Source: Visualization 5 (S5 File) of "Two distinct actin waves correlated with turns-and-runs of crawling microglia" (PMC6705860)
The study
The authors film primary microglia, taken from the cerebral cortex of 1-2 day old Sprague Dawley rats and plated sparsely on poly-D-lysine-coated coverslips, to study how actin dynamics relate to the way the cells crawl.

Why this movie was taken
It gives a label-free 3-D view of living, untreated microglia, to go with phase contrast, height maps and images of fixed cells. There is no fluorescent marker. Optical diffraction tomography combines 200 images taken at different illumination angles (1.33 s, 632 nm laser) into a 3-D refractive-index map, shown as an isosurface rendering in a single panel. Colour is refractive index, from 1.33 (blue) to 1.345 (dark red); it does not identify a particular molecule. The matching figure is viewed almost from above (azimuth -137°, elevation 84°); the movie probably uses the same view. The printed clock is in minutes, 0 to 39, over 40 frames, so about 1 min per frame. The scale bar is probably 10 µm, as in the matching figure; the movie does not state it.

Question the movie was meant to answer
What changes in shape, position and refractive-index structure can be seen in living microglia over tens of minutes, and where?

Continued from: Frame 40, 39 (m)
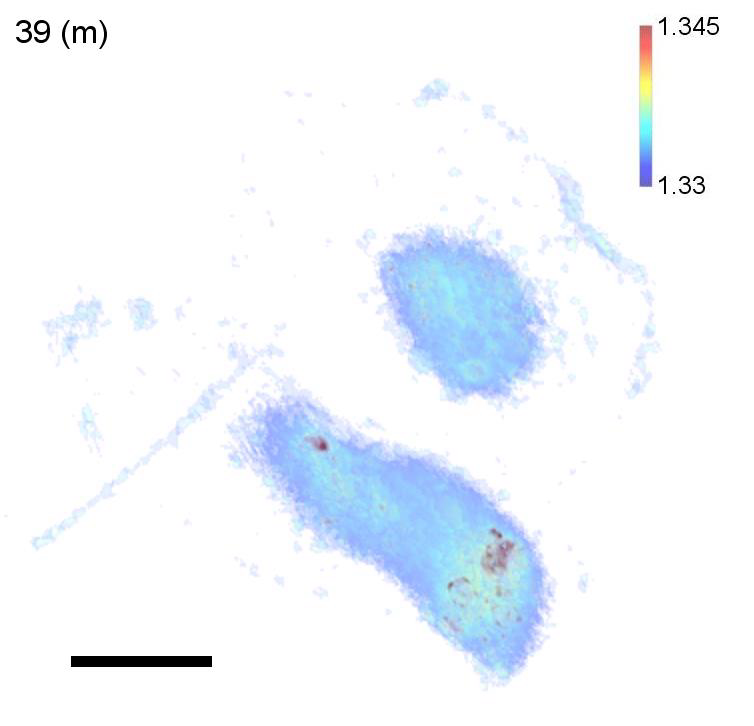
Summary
Microglia crawl when a thin, probably actin-driven lamellipodium extends and adheres, then contraction brings the body along. Here the two cells coordinate these steps differently. Margins ruffle and re-form within 1-2 minutes, while bodies move slowly.

The upper body's small steps add up to about 7 µm away from the strand over 39 minutes, about half of it by 18 minutes and 2 µm after 32. That is near 0.2 µm/min, slow beside the roughly 2.7 µm/min reported between turns in cultured rat microglia (PMC3110194). Its far-flank rim ends about 4 µm farther out toward the rear but only 1-2 µm elsewhere, so the body mostly catches up. This cell probably crawls or turns sideways relative to its initial broad front. The strand, perhaps its rear edge, straightens and is drawn about 4 µm sideways by 15-16 minutes, then stays still.

The lower cell mostly reshapes. Its tail narrows and is absorbed or retracts by 23 minutes, while its front bulges over 3 µm. The front then withdraws by 27 and extends again after 32. By 39 minutes the cell has stretched from roughly 21 µm, tail included, to 27 µm, around a waist. Contraction and adhesion probably cause this, but neither is labelled.

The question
The movie answers this partly. Shape change is clear: margins remodel throughout, and the lower cell goes from oval with a tail (0) to waisted (32) and elongated (39). Position change is clear for the upper body (0, 12, 18, 32, 39); the lower cell gains most at its front. High-index structure stays concentrated in the lower cell: a granule cluster toward its rear and a dense body at its front persist and move apart.

Absolute size and fine index changes are less secure. Both cells turn grainy and render smaller together at 16 and from 27 through 32, then recover abruptly at 33. The study's faster tomography movie shows whole-cell shading changes within 1.33 seconds, so reconstruction is the likelier cause. Thin lamellae fall below threshold, so true edges, height and the strand's owner remain unresolved.

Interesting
1. The lower cell's front dense body and granule cluster separate from about 9 µm to 15 µm, about half of this after 32 minutes. The dense body moves over 5 µm toward the upper cell and the cluster 3-4 µm away from it. The cytoplasm may stretch, or motors may carry them apart. Separation is certain, cause is not. Label lysosomes, lipid droplets and microtubules, then inhibit myosin II or depolymerise microtubules.

2. A ring recurs beside the cluster from 1 to 39 minutes, with gaps during grainy frames. It could be one long-lived vacuole or phagosome with a dense rim. I am moderately sure it is one structure. Combine tomography with a LAMP1 label and fluid-phase dextran, and inspect raw optical sections.

3. The upper body moves away from the strand while the lower cell's front extends toward it, with margins apparently crossing there. Contact makes many cell types, including fly haemocytes, repel each other (PMC4398973), so it might bias the upper cell's direction. One pair could do this by chance, and microglia also turn unprompted (PMC3110194); confidence is low. Label neighbouring membranes differently and compare many touching and isolated cells.

